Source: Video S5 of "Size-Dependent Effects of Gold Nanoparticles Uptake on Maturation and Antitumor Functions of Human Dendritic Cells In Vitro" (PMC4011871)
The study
The authors grow dendritic cells from monocytes of healthy human donors, give them gold nanoparticles of 10 nm or 50 nm, trigger maturation with bacterial LPS or heat-killed tumour cells, and test uptake, maturation, calcium signalling and effects on T cells.

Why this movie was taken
It is one of a set comparing calcium in living cells under different treatments. These cells were cultured for 24 h with LPS and 10 nm gold nanoparticles (10 µg/ml), on coated cover-slips, and loaded with the calcium dye Fluo-3. Fluo-3 signal is shown in false colour (bar at left: dark blue low, through red and orange, to white high). Light scattered by the gold was recorded in a separate channel; the green spots are probably this signal, though the caption does not say so. Single panel, confocal, acquired at 2 Hz per channel; the printed clock runs from 0 to about 304 s. Scale bar 25 µm.

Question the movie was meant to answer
How does the calcium signal of individual cells behave over about 5 min after this 24 h treatment?

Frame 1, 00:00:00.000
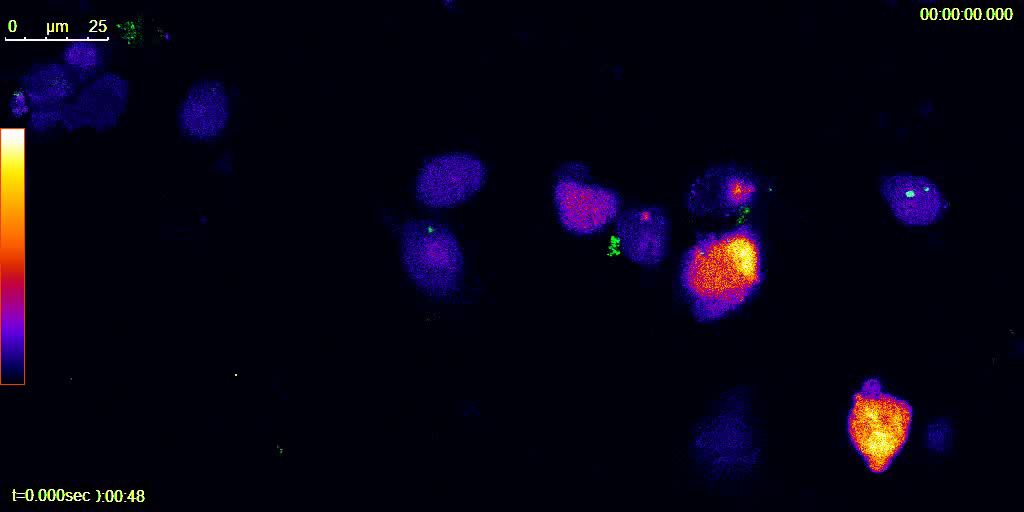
These are dendritic cells grown from human monocytes, sentinels that take up particles and, when LPS engages TLR4, mature into cells that activate T cells. At rest, such cells keep cytosolic calcium near 100 nM by pumping it out across the plasma membrane and into the endoplasmic reticulum. Release from those stores, followed by entry through store-operated channels, can raise it as single spikes, oscillations or a sustained plateau. The movie asks which pattern individual cells show after 24 h with LPS and 10 nm gold.

At this first moment the population is uneven: most cells have low Fluo-3 signal, one is intermediate, and two are high. One high cell is strong almost throughout and carries a small, dimmer protrusion, possibly a bleb; the other has its peak on one side, perhaps the nucleus or a calcium-rich region. A dim neighbour has only a small hot spot, which could be local calcium or dye trapped in an organelle. Because Fluo-3 is not ratiometric, loading and cell thickness also affect brightness, and a still frame cannot separate a spike from a lasting elevation or a damaged cell.

Probable gold forms compact spots within the outline of some low-calcium cells, consistent with uptake, and clusters beside others. Detectable gold therefore does not by itself mean high calcium.

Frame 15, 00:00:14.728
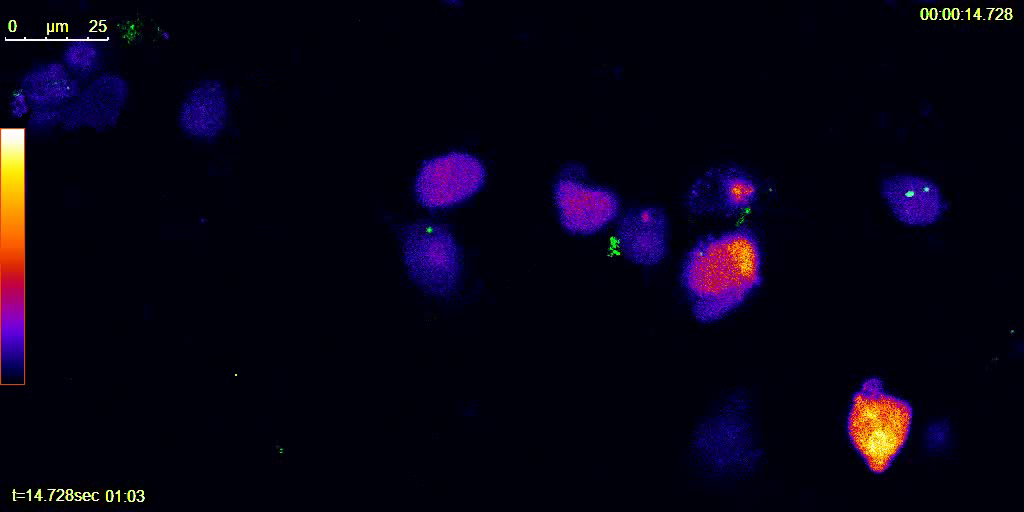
One dendritic cell, the oval one above its gold-bearing neighbour, makes a calcium transient: its Fluo-3 signal starts to climb at about 5 s, is highest near 9 s, then begins to ease but stays above its starting level. The rise spreads through most of the cell, slightly stronger on one side around the peak. Its shape is unchanged, so calcium is a better explanation than movement. Release from the ER through IP3 receptors, perhaps with store-operated entry, would fit these seconds-long kinetics, but the movie cannot show the source. The neighbour below does not follow, so the trigger appears to act within single cells.

The high cell with the one-sided peak loses signal steadily in both its bright region and its body, probably as pumps clear calcium after an earlier rise. Bleaching alone is less likely, because the other high cell dims much less; that cell looks like a sustained elevation so far. The hot spots in the dim cells persist, which favours trapped dye or a stable compartment over brief local release.

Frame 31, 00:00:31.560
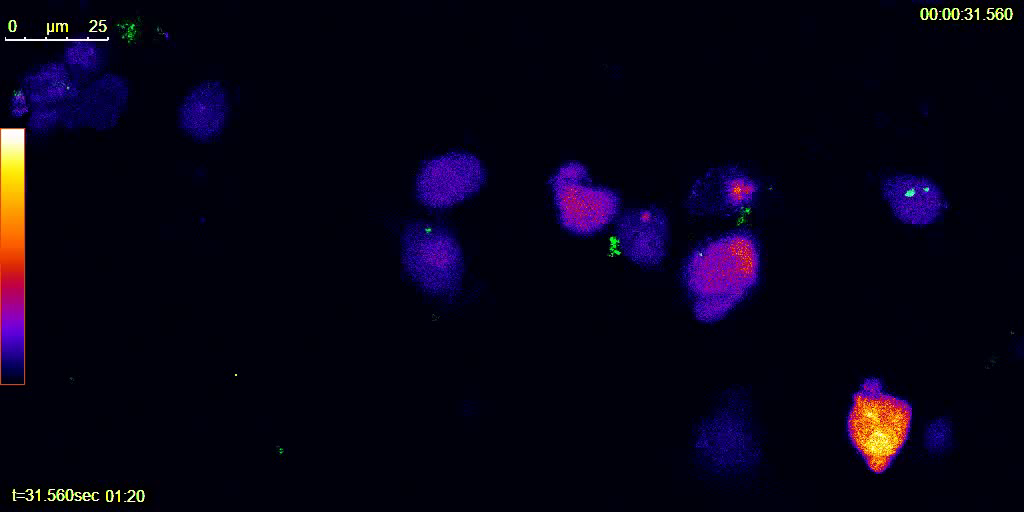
The oval dendritic cell ends most of its transient: its Fluo-3 signal falls by about two-thirds of its rise or more by 20 s, pauses in a small shoulder near 24 s, then declines slowly and is still slightly above its start. A rise of a few seconds and a slower decay make this a single spike so far, as expected when release stops and SERCA and plasma-membrane pumps clear calcium. The shoulder could be a little further release.

A member of the crowded cluster, the upper one with gold specks, gives a smaller, faster rise: its signal climbs by about half between 14 and 18 s and drops back partly by 23 s. The cells touching it show no such rise, so this also looks like a single-cell event.

Another event begins beside the intermediate cell. The dim cap on its upper edge roughly triples in brightness between about 25 and 29 s and stays up, while the main body rises only slightly. The cap could be a small neighbouring cell firing on its own, or a lobe of the same cell with partly separate calcium. It was already visible there, so it is not a new protrusion.

The cell with the one-sided peak loses signal fastest until about 20 s, then more slowly, and keeps its gradient. The brightest cell remains high, which supports a sustained elevation, possibly from failing calcium control.

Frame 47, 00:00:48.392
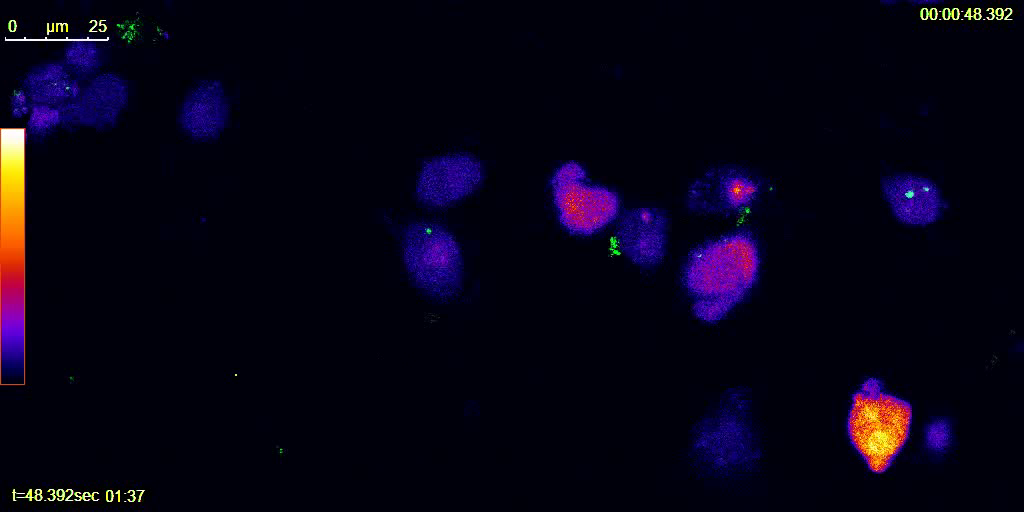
A small dendritic cell, or cell part, beside the brightest cell raises its calcium: its Fluo-3 signal begins to climb near 30 s, rises most steeply between about 38 and 45 s and stays up. The lowest member of the crowded cluster, some 200 µm away, appears to do the same. The two patches, however, match frame by frame and even in their fine grain, far more closely than two cells could, so they are almost certainly one signal shown twice by the imaging and count as one response. ATP leaking from the brightest cell could have triggered a true neighbour, but nothing here tests that.

The broad dim cell at the other side of the cluster has its own weak response, rising by more than half between about 39 and 45 s. Its start is more abrupt, which fits a separate release or entry of calcium.

The intermediate cell's body now climbs slowly, most on the side under the cap, while the cap stays bright. Calcium spreading from the cap would fit if they are one cell, but a separate slow entry would look similar.

The oval cell keeps falling to about 45 s, a slow tail that suggests continued pumping. The brightest cell holds its elevation, and the gold-bearing low cells near it and the oval cell stay quiet.

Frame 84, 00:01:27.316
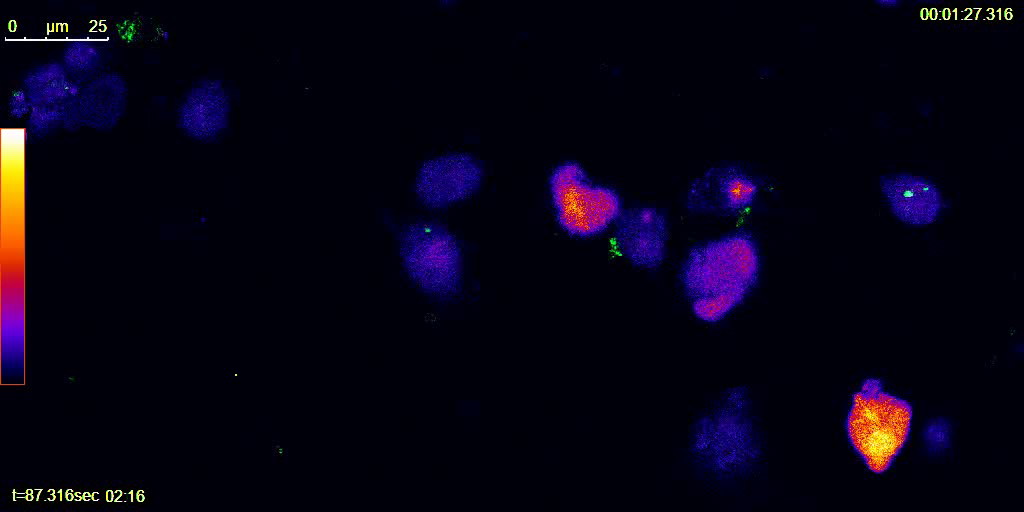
The intermediate dendritic cell builds a slow, lasting calcium elevation: its Fluo-3 signal climbs until about 72 s, levels off to about 82 s and has barely begun to ease, still highest on the side under the cap. A rise over tens of seconds is much slower than the oval cell's spike and would fit calcium entry, probably store-operated, balanced by pumping; in other human dendritic cells, LPS does open store-operated entry through STIM1 and Orai1 [PMC3659124]. The cap also stays high, brightest near 82 s, and the touching neighbour remains low, so the signal does not pass on to it.

The small body beside the brightest cell falls back, mostly by about 62 s, and its matching patch in the cluster falls with it. The broad dim cluster cell recovers by about 75 s. Both were transients.

The cell with the one-sided peak keeps dimming in its body, but its lower lobe rises from about 72 s and ends brighter than most of the body. Opposite trends so close together argue for a separate small cell, or a lobe with restricted calcium exchange. The brightest cell stays high, and the gold-bearing low cells remain quiet.

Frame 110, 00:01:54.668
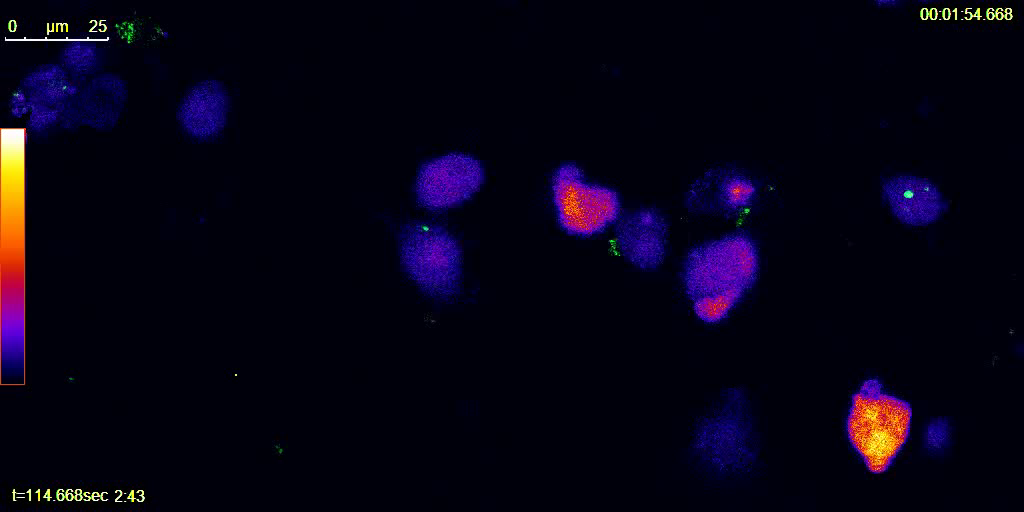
The oval dendritic cell fires again: its Fluo-3 signal stays near baseline until about 110 s, then rises through the whole cell by 115 s, with no change in outline. The first rise began near 5 s, so the cell is not limited to a single spike. About 105 s of quiet and recovery would allow its ER to refill and its IP3 receptors to regain sensitivity, but two events do not establish a regular oscillation. Its gold-bearing neighbour again fails to follow, which supports a trigger within the cell.

The intermediate cell's cap loses about half its signal while its body eases by little more than a tenth and stays clearly elevated. This separation strengthens the case for a small separate cell or a poorly connected lobe. Likewise, the lower lobe of the one-sided cell keeps rising as the adjoining body dims a little.

The gold cluster outside the cell touching the intermediate cell scatters only about half as much as before, while other gold stays constant. Slow movement out of the focal plane or detachment would explain this; uptake cannot be claimed, because no gold appears inside the cell. That cell's own hot spot fades too, so a wholly stable dye deposit is less certain. The brightest cell remains high.

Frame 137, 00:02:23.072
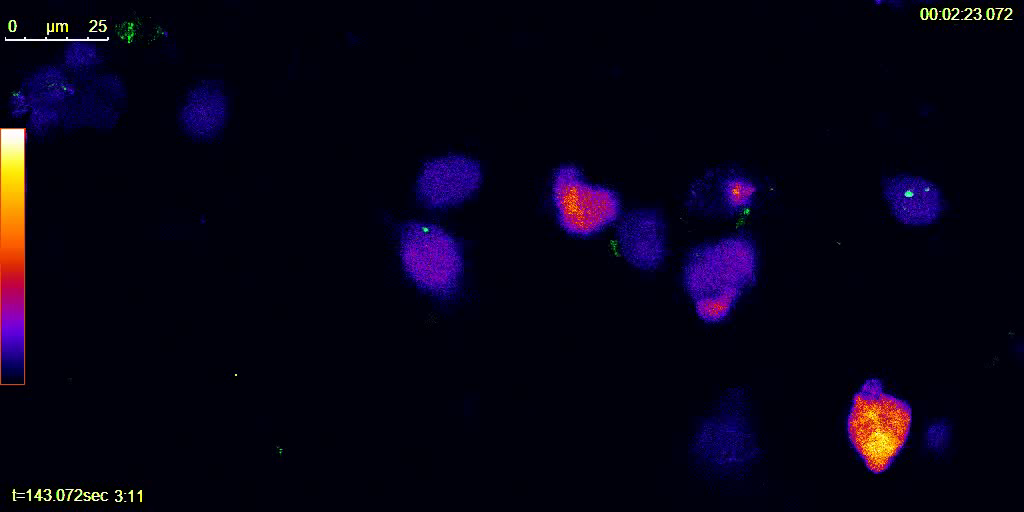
The gold-bearing dendritic cell below the oval cell now raises its own calcium, so detectable gold does not prevent a calcium rise. Its Fluo-3 signal, previously strongest near the centre, lifts slowly by about a fifth between 124 and 138 s, then turns sharply upward at about 139 s and is still climbing at 143 s. A slow foot followed by a steep rise would fit a small leak or release that reaches the threshold for regenerative release from the ER. The rise follows the oval cell's second spike, so a released signal such as ATP is possible, but no comparable response followed the first; an independent rise remains likely.

The isolated cell between the oval cell and the crowded cluster also gives a weak transient, about a quarter above its level, peaking near 119 s and fading over the next 20 s.

The oval cell's second transient is brief: its signal peaks near 120 s and falls mostly by about 139 s, again consistent with pumping. The lower lobe of the one-sided cell stops rising and eases slightly. The intermediate cell and the brightest cell remain elevated, so transient and sustained patterns still coexist.

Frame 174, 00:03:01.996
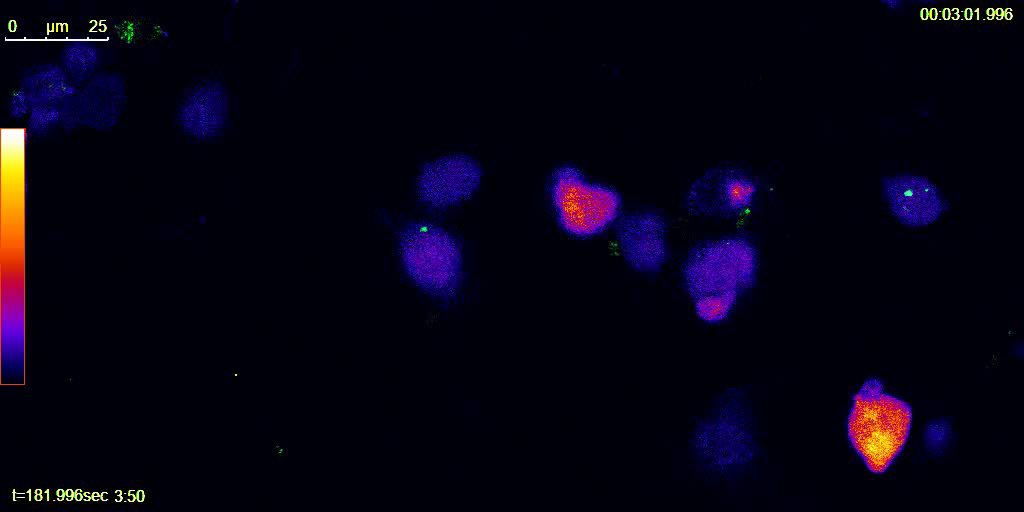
The gold-bearing dendritic cell completes most of its calcium transient. Its Fluo-3 signal rises steeply to a peak near 154 s, about 15 s after the upturn, strongest in the cell interior, then falls over the next half minute and by 182 s is below its 143 s level. Both phases are slower than the oval cell's spikes. Release or entry that briefly outpaces the pumps would fit, and gold bound to or inside this cell has not stopped it from clearing calcium. The oval cell only settles toward baseline, so the signal does not pass back to it.

The isolated cell near the cluster gives a second weak transient, peaking near 162 s and over by about 175 s, some 43 s after its first. Repeated release is likely, although a slow focal wobble visible in other cells may add to it.

The intermediate cell does not simply hold its plateau: its body brightens by nearly a tenth to a second, low peak near 157 s and eases again, as if entry or release had briefly gained on the pumps. The lower lobe of the one-sided cell continues to lose signal. The brightest cell declines slowly without oscillating, still compatible with either sustained entry or failing calcium control.

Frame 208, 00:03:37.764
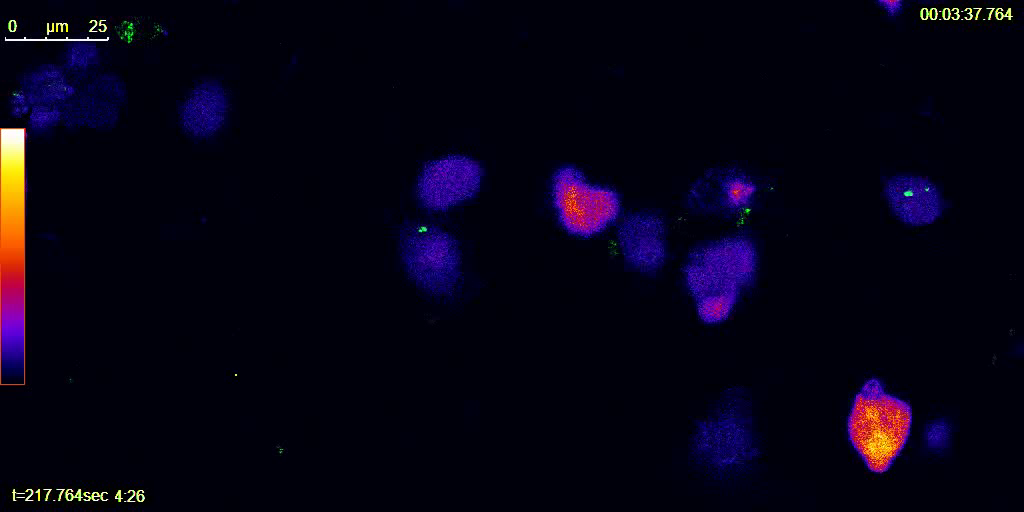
The oval dendritic cell begins a third calcium rise: its Fluo-3 signal is still low near 204 s, then climbs across the whole cell to a peak near 217 s, with its outline unchanged. Onsets near 5, 110 and 206 s, about 100 s apart, now favour a slow oscillation over unrelated spikes. ER refilling and recovery of IP3 receptors could set that interval, though three events are few. Each peak is lower than the last, so the store may be releasing less each time, or dye loss and bleaching may be shrinking the signal.

The isolated cell between the oval cell and the crowded cluster gives its third transient, the briefest: its signal rises by about two-thirds to a peak near 206 s and is mostly gone by 214 s. Peaks near 119, 162 and 206 s are about 43 s apart, a faster and more even rhythm than the oval cell's. A cell cut off by the upper edge also brightens from about 185 s; calcium entry is possible, but its outline extends further into view, so movement contributes.

The gold-bearing cell finishes its recovery by about 200 s, slightly dimmer than before its transient, and does not follow the oval cell. The intermediate and brightest cells remain elevated, easing slightly.

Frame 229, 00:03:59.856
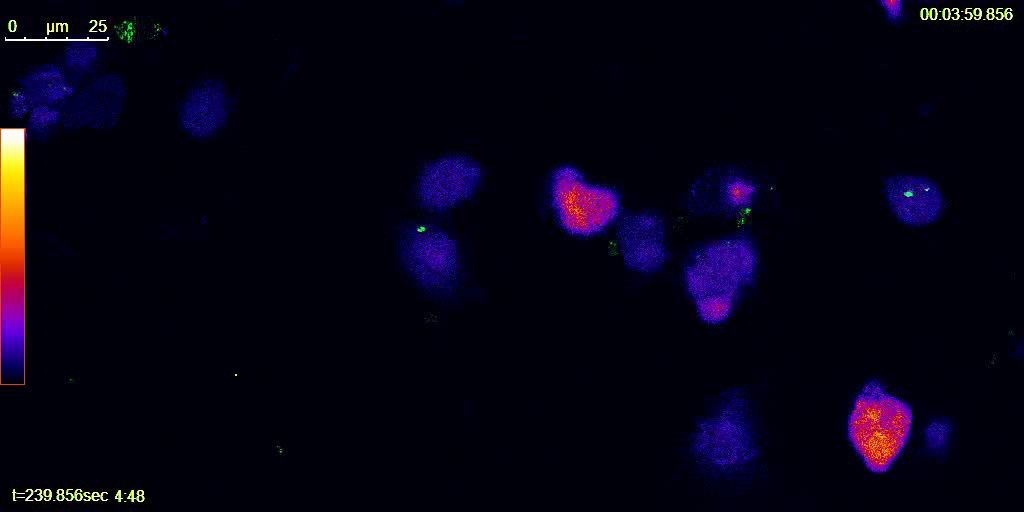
The brightest dendritic cell, sustained until now, abruptly begins to lose its Fluo-3 signal at about 236 s and is down by roughly a fifth within 4 s. The loss runs through the whole cell, including its small protrusion, while the other cells change little and its own outline stays the same, so focus is not the cause. Before this it had faded only slowly, as quiet cells also do through bleaching or slow dye loss. The sudden turn could mean that calcium entry has stopped and pumps are clearing calcium, or that the plasma membrane has failed and dye is leaking out; the first seconds cannot tell these apart. The cell still remains far above most others.

The oval cell completes most of its third transient: its signal is still raised near 223 s, then declines gradually across the whole cell. The return follows the same faster-rise, slower-decay course as the earlier two, so each cycle probably ends with SERCA and plasma-membrane pumps clearing a brief release. Its gold-bearing neighbour again gives no clear response, which further weakens the idea that the oval cell's spikes trigger it.

The intermediate cell holds its plateau, and the lower lobe of the one-sided cell eases only slightly.

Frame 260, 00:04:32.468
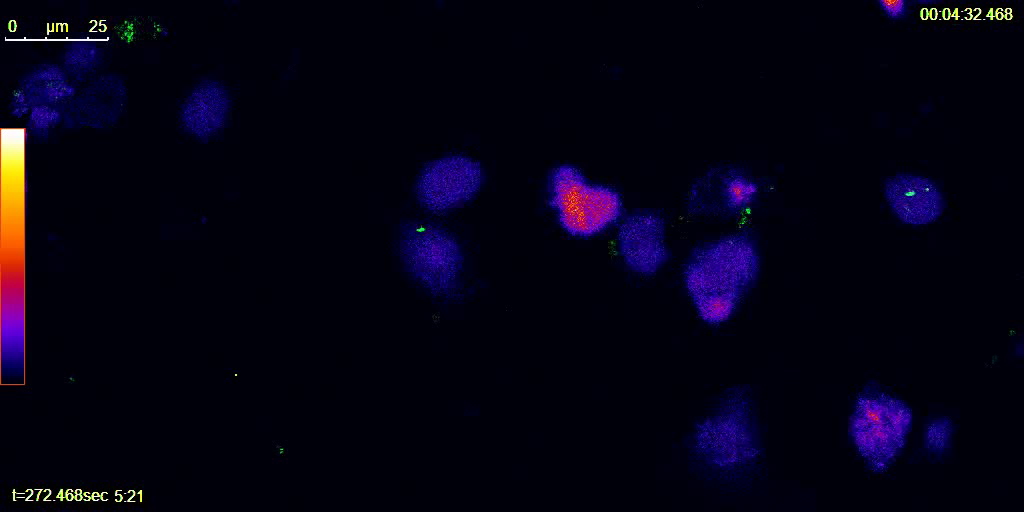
The brightest dendritic cell loses its long-held high Fluo-3 signal. The drop is steepest between about 238 and 250 s, slows by about 256 s, then nearly levels off, while its neighbours stay steady.

The loss runs through the whole cell but unevenly. The rounded lower region, the brightest until now and perhaps the nucleus, loses over four-fifths and ends dimmer than the middle; the small protrusion nearly vanishes; a patchy interior with one brighter area above the centre remains. Two readings fit. Pumps may be clearing calcium after entry stops, or the plasma membrane may have failed, letting Fluo-3 leak out while dye in organelles stays behind. A protrusion that falls below resting cells and a patchy remnant make leakage somewhat more likely, but only a viability dye could decide. If the cell is releasing ATP, its small neighbour shows no response.

The oval cell makes a fourth, weak rise: its signal lifts by about a quarter across the whole cell from 257 to 262 s and stays up. It comes only about 50 s after the third onset, so the 100 s rhythm is not kept. The isolated cell near the cluster brightens slightly at the same time, perhaps partly through focus. The intermediate cell keeps its plateau and the gold-bearing cells stay low.

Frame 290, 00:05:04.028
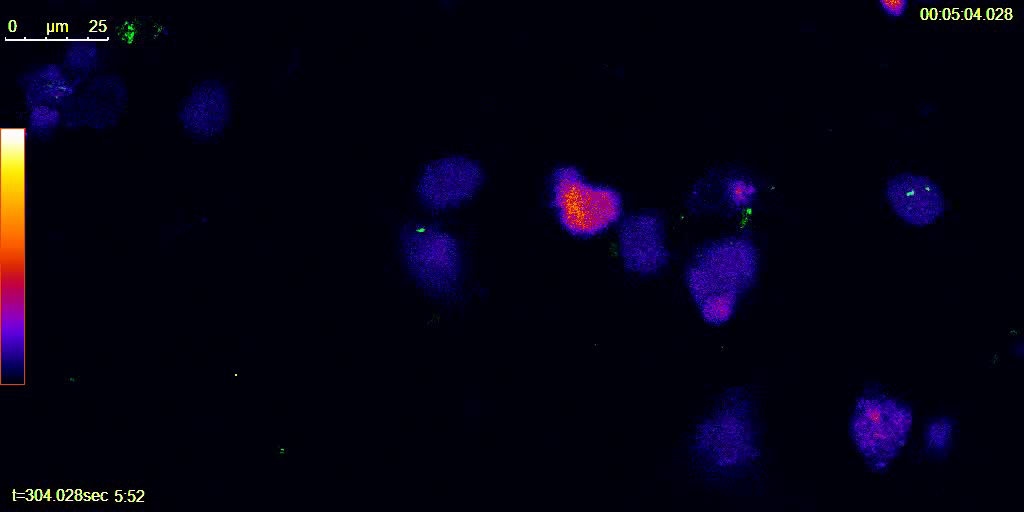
The oval dendritic cell ends its weak fourth rise: its Fluo-3 signal stays slightly up until about 290 s and returns to baseline by 304 s. This low, flat elevation of some 30 s differs from its earlier spikes. Onsets near 5, 110, 206 and 258 s show repeated activity with smaller and smaller responses, not a fixed rhythm.

The intermediate cell's body rises again from about 280 s, by roughly a tenth, while its cap ends dimmer. Calcium entry probably gains slightly on pumping in the body, and the cap still behaves like a separate cell or a poorly connected lobe. The cell at the upper edge is now bright, but movement into view remains part of the explanation. No large new spike appears elsewhere.

The brightest cell stays at its reduced, patchy level with little further loss. Either calcium clearance to a new steady level or dye retained in organelles after leakage would fit, so its fate remains open.

Over five minutes, these cells show quiet baselines, transients and sustained elevations side by side. The gold-bearing cells end low; in the one with the transient, the gold spot has crept about 2 µm along the cell edge since the start. This movie alone cannot separate effects of gold from those of LPS.

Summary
Monocyte-derived dendritic cells normally keep cytosolic calcium low by pumping it out of the cell and into the ER; release and entry raise it. After 24 h with LPS and 10 nm gold, these cells behave individually. The oval cell makes three transients, beginning near 5, 110 and 206 s, each lower than the last, and a weak fourth rise near 258 s. The isolated cell near the cluster gives three small transients, peaking near 119, 162 and 206 s. Two cluster cells respond once, near 18 and 45 s, and a small body beside the brightest cell peaks near 50 s. The gold-bearing cell below the oval cell lifts slowly from 124 s, rises steeply from 139 s to a peak near 154 s, and recovers by about 200 s. The intermediate cell climbs until about 72 s and stays high with slow ups and downs. The cell with the one-sided peak declines from the start, while its lower lobe rises from 72 s to about 118 s and then eases. The brightest cell stays high until about 236 s, then loses most of its Fluo-3 signal by 256 s. Release, entry and pumping probably shape these patterns, but their sources were not tested.

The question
Individual cells show no common calcium pattern: some are quiet, some make single or repeated transients, and a few stay elevated for minutes. The movie answers the question partly. The patterns are clear: compare 0 and 48 s for the cap and one-sided cell, 154 s for the gold-bearing cell's peak, 218 s for the oval cell's third spike, and 304 s for the elevated intermediate cell and the brightest cell's loss. Fluo-3 gives no absolute level; quiet cells fade steadily, a slow focal wobble moves some signals by a little, and one patch in the cluster duplicates the small cell's signal. In the companion LPS-only movie and the 50 nm gold movie, most cells are quiet and one or two make large transients; in the immature-cell movie, many fluctuate repeatedly. With one field each, effects of gold, LPS and poor cell health still cannot be separated.

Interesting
1. The oval and isolated cells fire repeatedly, at about 100 s and about 43 s intervals at first, while the oval cell's touching neighbour does not follow its spikes. This could be cell-intrinsic oscillation set by store refilling. I am confident of the oval cell's three spikes, less of the rhythms or the small events. Record for 30 min with focus lock, then block IP3 receptors, SERCA or store-operated entry, and add apyrase to test ATP signalling.

2. The cap and the lower lobe change calcium differently from the bodies they touch. They may be separate small cells or poorly connected compartments. The difference is clear, its cause uncertain. A membrane dye with z-stacks would show boundaries; photobleaching one part would test exchange.

3. The brightest cell drops abruptly after nearly four minutes high, keeps a patchy remnant, and its small protrusion almost vanishes. Membrane failure with dye leakage seems somewhat likelier than calcium clearance, with low to moderate confidence. Add propidium iodide and a calcium-insensitive cytosolic dye, and compare frequency with and without gold.

